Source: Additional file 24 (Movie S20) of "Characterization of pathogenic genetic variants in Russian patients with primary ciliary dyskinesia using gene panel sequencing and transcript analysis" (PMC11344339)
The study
The authors examine 21 Russian families with a diagnosis of primary ciliary dyskinesia (PCD), an inherited disorder of motile cilia, combining clinical examination, high-speed video microscopy of airway cells, gene-panel sequencing and transcript analysis.

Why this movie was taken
It is one of a set with one recording per proband. The cells are ciliated respiratory epithelial cells from patient PCD-#20 II1, a 13-year-old boy with suspected PCD, chronic polypous rhinosinusitis and normal organ position. They were collected by brush biopsy (nasal or bronchial; which is not stated for this movie), suspended in saline and placed under a coverslip. Single panel, phase contrast, 40X objective, no stain or fluorescent marker, so colours report nothing specific. The methods give recording at 124 frames per second, viewed in slow motion, from the top or the side; the view, playback rate and scale of this file are not stated, and no clock or scale bar is visible in the frames supplied.

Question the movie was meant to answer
Do this patient's airway cilia move, and if so, with what beat pattern and coordination across the cells in view?

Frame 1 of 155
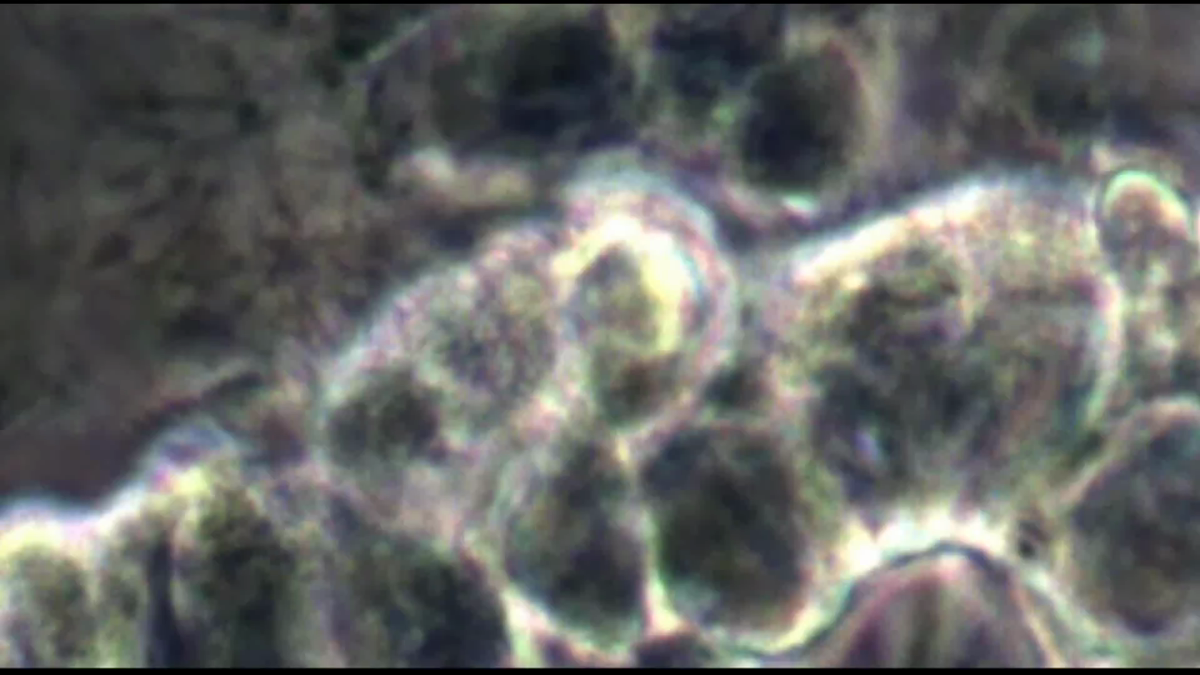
This is a strip of airway epithelium brushed from the patient, in which cells still adhere to one another and probably turn their apical faces toward the open fluid. In healthy airways, each multiciliated cell carries a few hundred cilia, each built on a 9+2 microtubule axoneme. Dynein arms burn ATP to slide neighbouring doublets; nexin links and the basal anchorage turn sliding into bending, while the central pair and radial spokes help shape the stroke. Neighbouring cilia beat slightly out of phase, at roughly 10 to 15 Hz, so waves sweep mucus along. PCD mutations can stop, stiffen, slow or disorganise that beat. The boy's normal organ position does not exclude PCD, since laterality is often normal even when nodal cilia fail.

The cells are a mixed group: columnar cells stand side by side at one end of the strip, while others have rounded up or bulge from its edge, probably from brushing. One domed cell holds a bright, crescent-bordered body, perhaps a vacuole or an overlapping cell. A thin pale fringe along the free edge may be cilia, but phase halo looks similar, and individual shafts are not resolved. One frame cannot show whether anything beats; movement confined to that fringe would be the first sign of working axonemes.

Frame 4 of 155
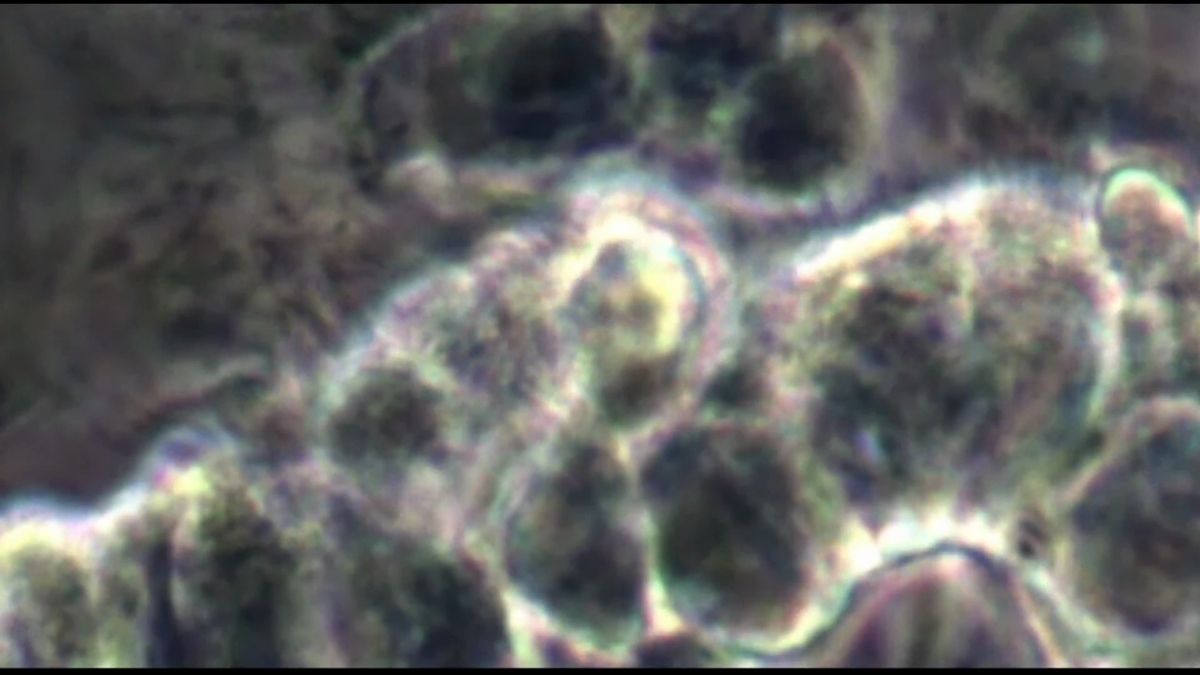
The epithelial strip holds still while fine texture over some of its cells changes, which is what beating cilia would do to cells that stay attached. Across the large domed cell, bands and grains rearrange between frames, and the bright body in the neighbouring cell changes its inner pattern, yet both outlines keep their place. Drift or a focus shift should have affected the whole strip together. Cilia sweeping over a surface tilted toward the viewer would probably produce this flicker; moving granules are less likely at this speed, but compression could contribute.

Along the crest of the domed cell, the pale fringe now shows faint, closely spaced striations, and a patch of darker, longer projections above it shifts its pattern. This favours cilia over pure halo, though no shaft can be followed through a stroke. Motion steps between frames are uneven, as if a recorded frame were sometimes missing, so at 124 per second about 24 to 32 ms has passed, roughly a quarter to a half of a normal beat. Frequency, amplitude and coordination remain open.

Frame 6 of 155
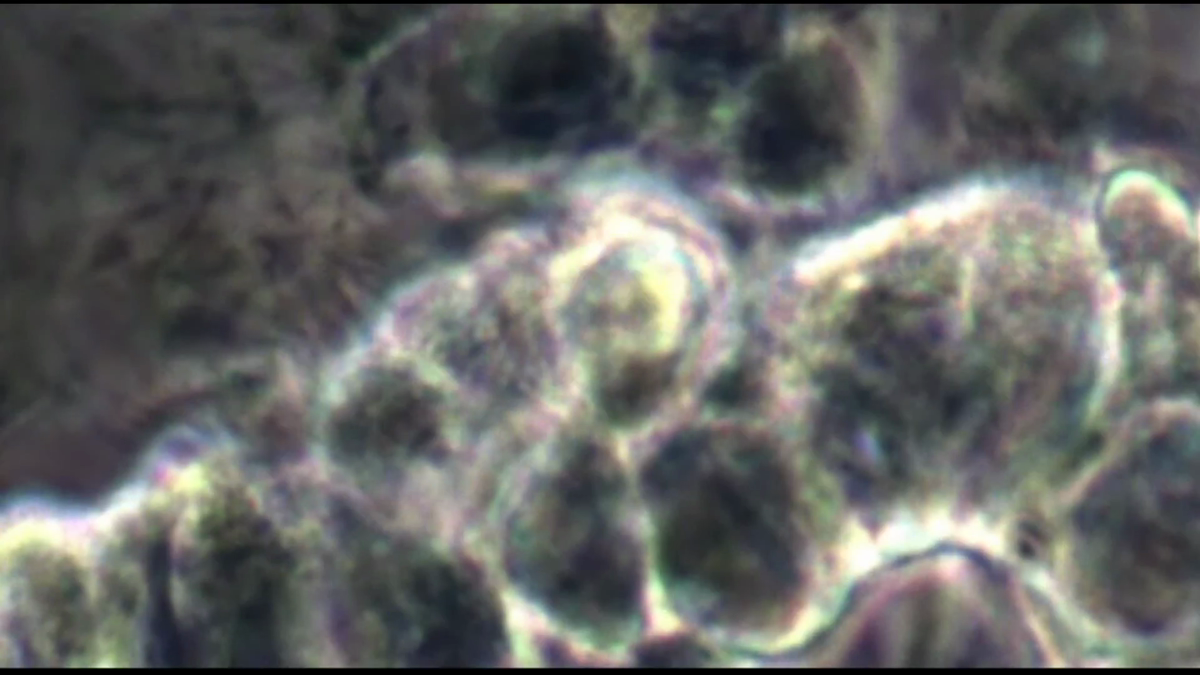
The ciliary fringe on the domed cell stays upright over this interval, with no wide sweep visible. Its closely spaced striations persist along the crest, only softening slightly, which strengthens the case that they are cilia. If these are consecutive frames at 124 per second, about 16 ms has passed, roughly a fifth of a normal beat. A healthy effective stroke would probably tilt the shafts visibly in that time, but cilia in a slow phase, or bending toward the viewer, could look just as still. Stiff or immotile axonemes therefore remain possible, not established.

Change is clearer elsewhere. The bright body in the neighbouring cell loses its darker inner patches while its rim stays put, and pale texture beneath the small round cell beside the dome rearranges into a more upright streak. Cilia moving above or below these cells could cause this local flicker, though compression may contribute. No beat cycle or travelling wave can yet be followed.

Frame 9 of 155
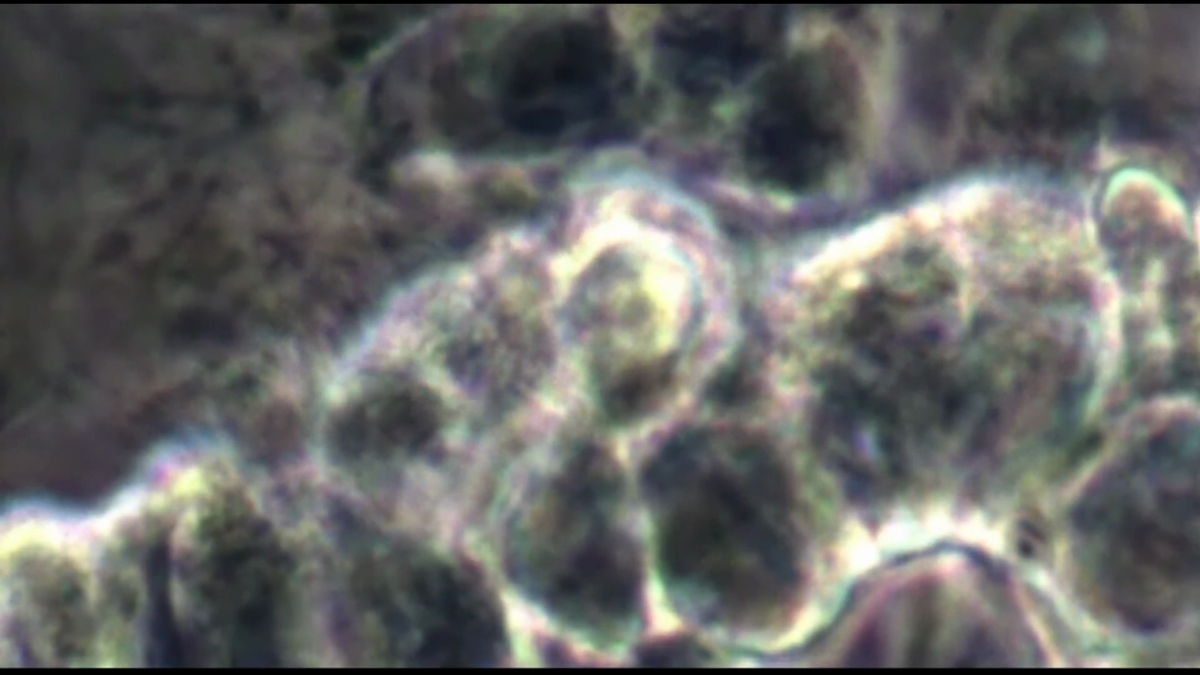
The cells stay anchored while the surface over the bright body keeps changing, which fits locally confined ciliary motion better than movement of the whole epithelium. A dark patch gradually returns to the body's upper margin, after its inner patches had faded in the previous interval, and the layered pale border around it shifts slightly. A vacuole would not normally remodel and recover within tens of milliseconds, so cilia passing above or below this cell are a more likely cause. A slight rocking of the cell, or compression, could also alter the contrast. One fading and return is not a measured beat.

In the notch beside the columnar cells, a pale oblique band that had lain flat over them loses its sharp outline and begins to break up, while the cells beneath barely shift. It is probably a group of cilia lying over and starting to lift, although its shafts are not yet separate. The domed cell's grainy apical texture rearranges, but its crest fringe makes no clear effective or recovery stroke. About 24 to 32 ms is too short to call the fringe stiff, and viewing angle could hide bending. No wave passes visibly between cells.

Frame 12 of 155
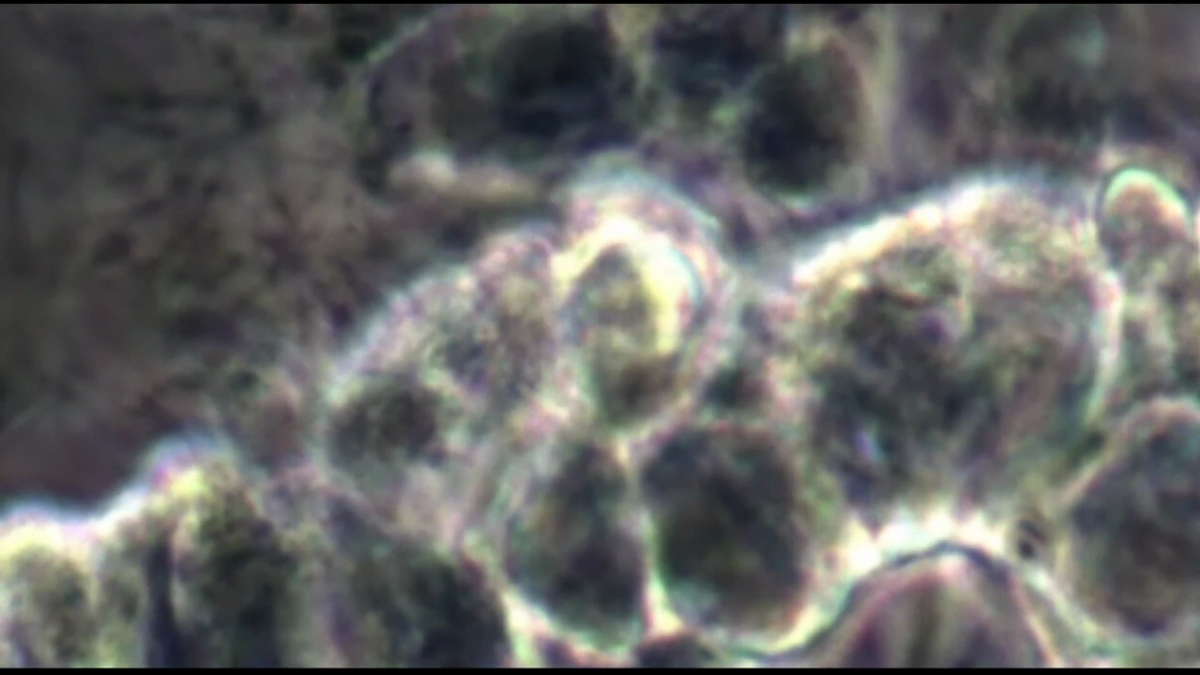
Motion is clear at the free margin of the cell holding the bright body, which supports active cilia there, because the margin changes stepwise in one direction while the cell stays anchored. Along its cap, the soft pale border draws into a thin, sharp line at the shoulder facing the large domed cell. Meanwhile a pale strand in the adjoining gap blurs away, and on the other side of the cap separate pale patches merge into a streak. Cilia leaning over together, seen obliquely, could do this; a moving mucus strand or slight cell rocking could too.

The pale band lying in the notch beside the columnar cells keeps coming apart and lifting off them, and short upright shafts begin to show near its base. That is what a group of cilia rising from a bent position would look like. The dark area inside the bright body keeps extending upward. Over the domed cell's crest, dark upright projections become more distinct, but no full stroke can be followed. Over roughly 24 ms, motion is therefore present in several patches, but neither a return stroke nor a wave between cells is visible.

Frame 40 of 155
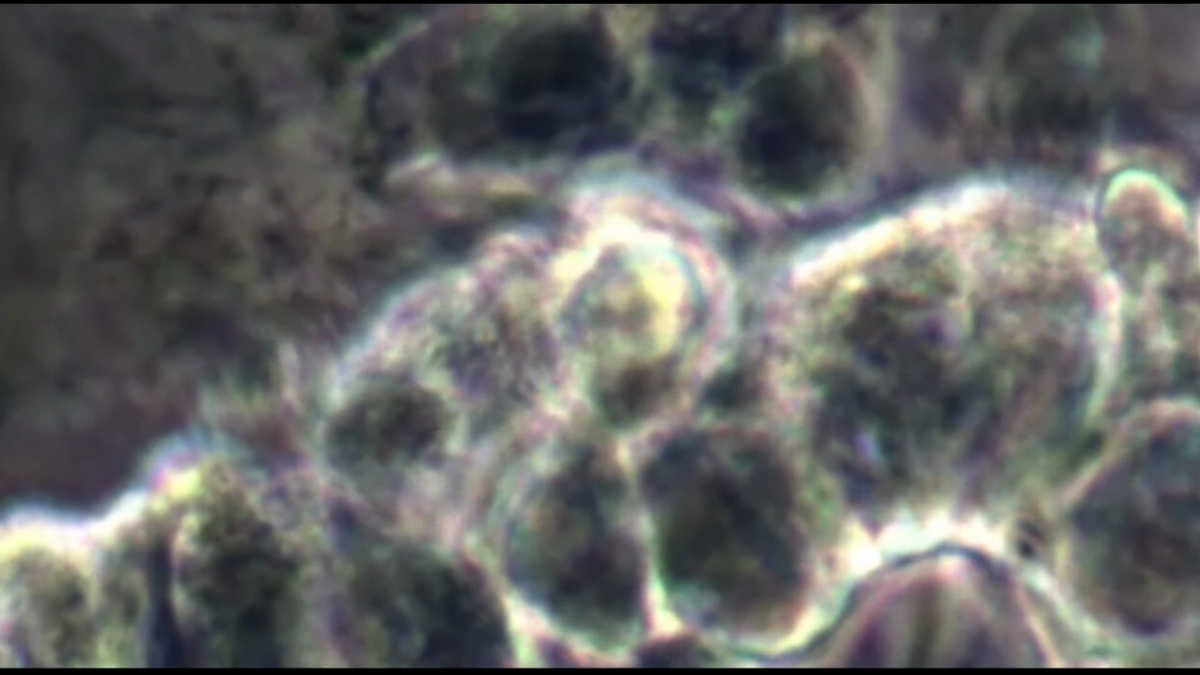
The notch cilia are motile and swing widely: the pale band that lay over the columnar cells rises until separate, hair-like shafts stand upright in the notch. The rise, already begun in the previous interval, takes about 0.1 s in all; the shafts then hold upright for the rest of this interval, about 0.2 s, with only slight changes at their tips. As they rise, the columnar cells' free edge settles back by less than a tenth of a cell's width, so the cilia and these cells move together, probably because the stroke pulls on cells loosened by brushing. Dynein-driven bending explains a rooted, ordered rise better than a passing mucus strand.

The free margin of the cell with the bright body moves back and forth much faster. The sharp line at its shoulder gives way to a broader border and re-forms, and the pale strand beside its cap repeatedly shortens into a blob and stretches out. Over the domed cell's crest, hair-like shafts also change tilt, so this crest is not inert. The patches differ greatly in pace, and no wave is visible from cell to cell; viewing angle may hide some bending, so no specific PCD defect can be named.

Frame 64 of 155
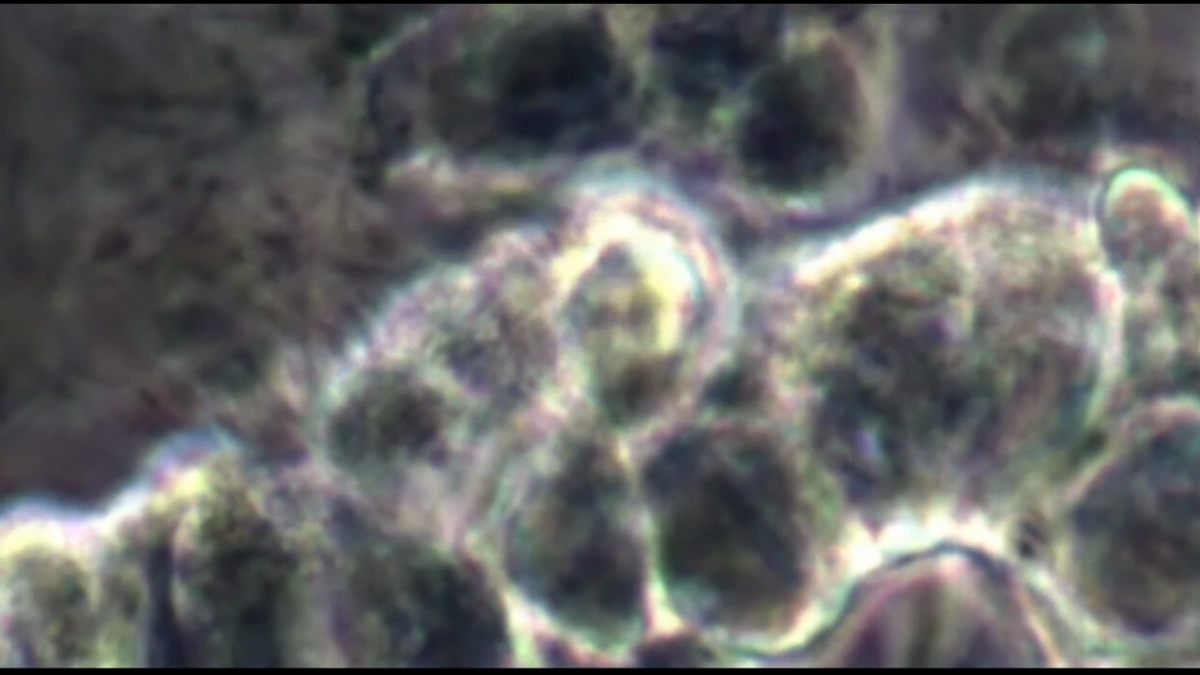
Cilia beside the cell with the bright body beat rhythmically, since the strand on the outer side of its cap breaks into a blob and re-forms while the cell keeps its place. A round takes about 11 frames; allowing for the missing recorded frames, that is about 0.11 s, or 9 Hz, near the normal range, though it rests on a moved strand rather than a tracked shaft. On the side facing the domed cell, another streak brightens about half a round after each blob and then fades. The repetition points to local bending or stirring rather than drift.

The notch tuft follows a different and much slower course. Its shafts stay upright for most of this interval, then lean together toward the columnar cells, and are about halfway over at its end; they look hazier because they are bending, not because cilia are lost. Over the domed cell's crest, hair-like shafts tilt and straighten at an intermediate pace, with similar postures about 0.18 s apart. Neighbouring patches therefore beat at different rates. Cell-to-cell waves are not visible, and either brushing damage or a ciliary defect could leave cells unsynchronised.

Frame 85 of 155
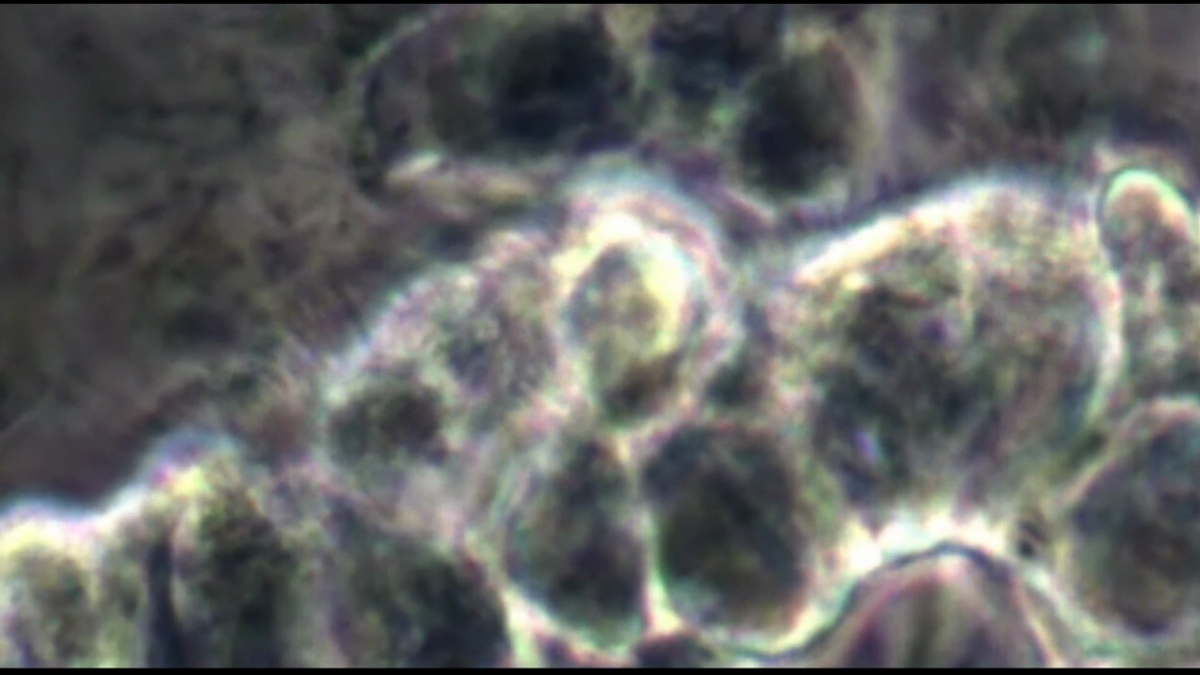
The notch cilia complete a wide bend and begin to recover. They finish leaning over the columnar cells, lie nearly flat for about 0.08 s, and by the end of the interval start to lift, the band they form breaking up as it did near the start of the movie. The whole lean took about 0.16 s, longer than an entire normal beat. From the first lifting to this one is about 77 frames, or 0.74 s with the missing frames counted, so this tuft cycles at only about 1.3 to 1.4 Hz. The columnar cells' edge rises again as the tuft lies over it, which fits a shared mechanical pull.

Around the cap of the cell with the bright body, the faster rhythm persists for about two cycles without tiring. The streak facing the domed cell builds from haze into a sharp line, then thins, while the outer strand rounds into a blob and stretches out again slightly later. One group of cilia stirring both sides could produce this lag, as could two groups beating out of phase. The tuft's slow motor cycle beside this fast one shows that cells in one strip are not sharing a beat.

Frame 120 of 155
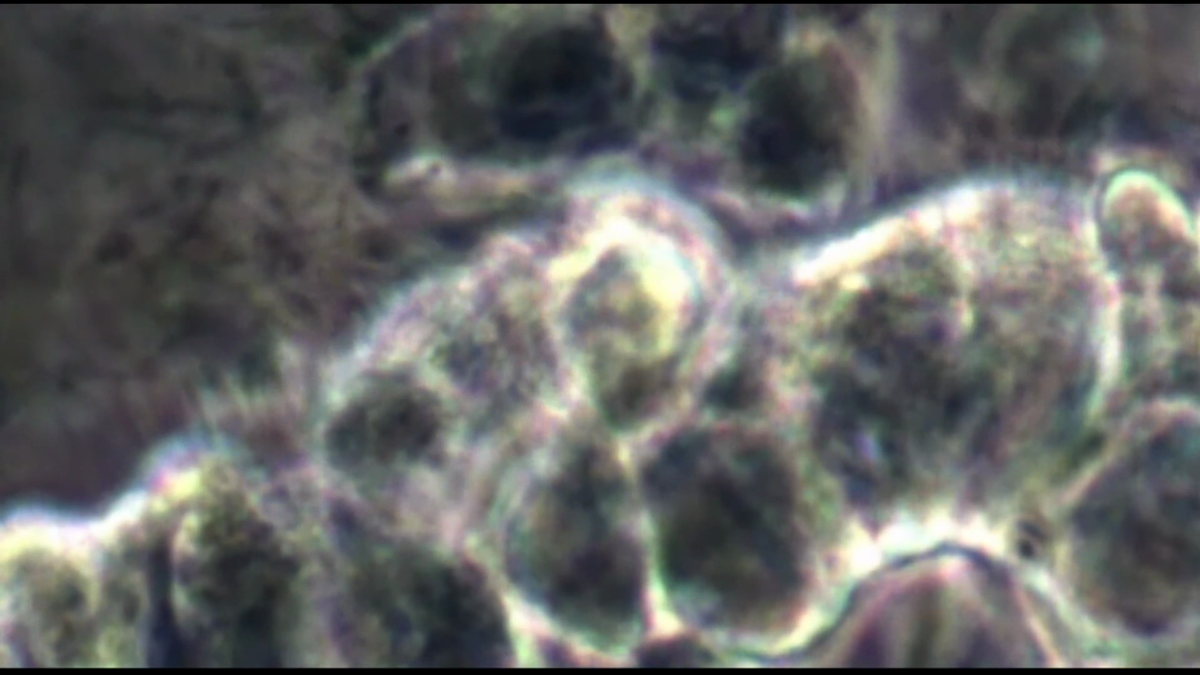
The notch tuft repeats its slow beat: its cilia rise from lying over the columnar cells to upright in about 0.13 s, then hold there, their separate shafts nearly still, for the rest of the interval. The rise follows the same course as the first, with the columnar edge settling back again, so this is a recurring stroke rather than a chance swing. The stillness is a pause within a long cycle and does not mean that the axonemes are rigid. Healthy cilia do not normally hold one posture for the length of several beats; low energy supply, injury, mucus drag or faulty dynein control could all slow them, and the movie cannot separate these.

Around the cap of the cell with the bright body, the outer strand completes roughly three more rounds of blob and stretch at its steady pace, with no sign of tiring. The streak facing the domed cell also brightens and fades, but no longer at a fixed lag behind the strand, which favours two groups of cilia over one. The hair-like shafts over the domed crest keep changing tilt. No wave joins the cells.

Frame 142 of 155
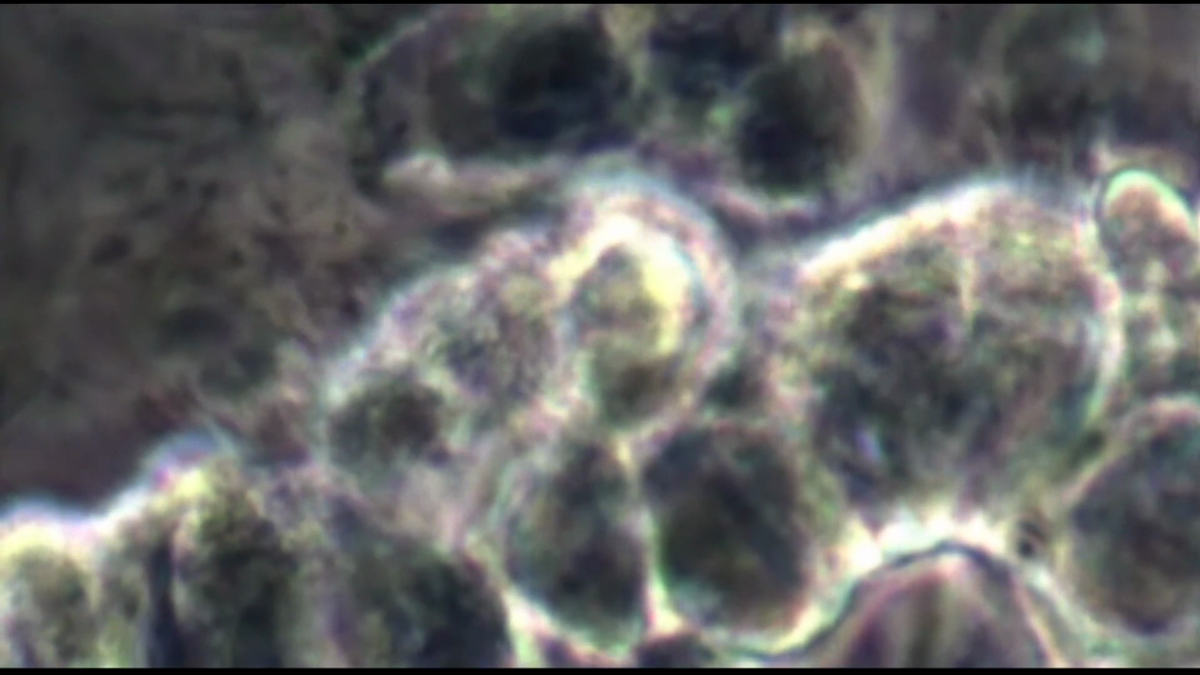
The cilia around the cap of the cell with the bright body keep beating, but the two sides of the cap have drifted apart in phase. The streak at the shoulder facing the domed cell now peaks about nine frames after the outer strand's blob, where it once followed by about five; a single group of cilia should keep a constant lag, so two groups with slightly different rates are more likely. The streak sharpens, then breaks away from the cap within about two frames. Just after that break, the bright body loses its upper dark patch and regains it by the end of the round, so its flicker probably belongs with the streak's cycle, as passing cilia or slight rocking would produce. Fast and slow phases resemble effective and recovery strokes, but uneven frame sampling could mimic them.

The notch tuft stays upright for most of the interval, then begins leaning toward the columnar cells again and is about halfway over at its end. Its shafts blur because they are bending. Over the domed crest, a pale shaft-like bundle also swings against its neighbours. Motility is clear in several patches; coordination between them is not.

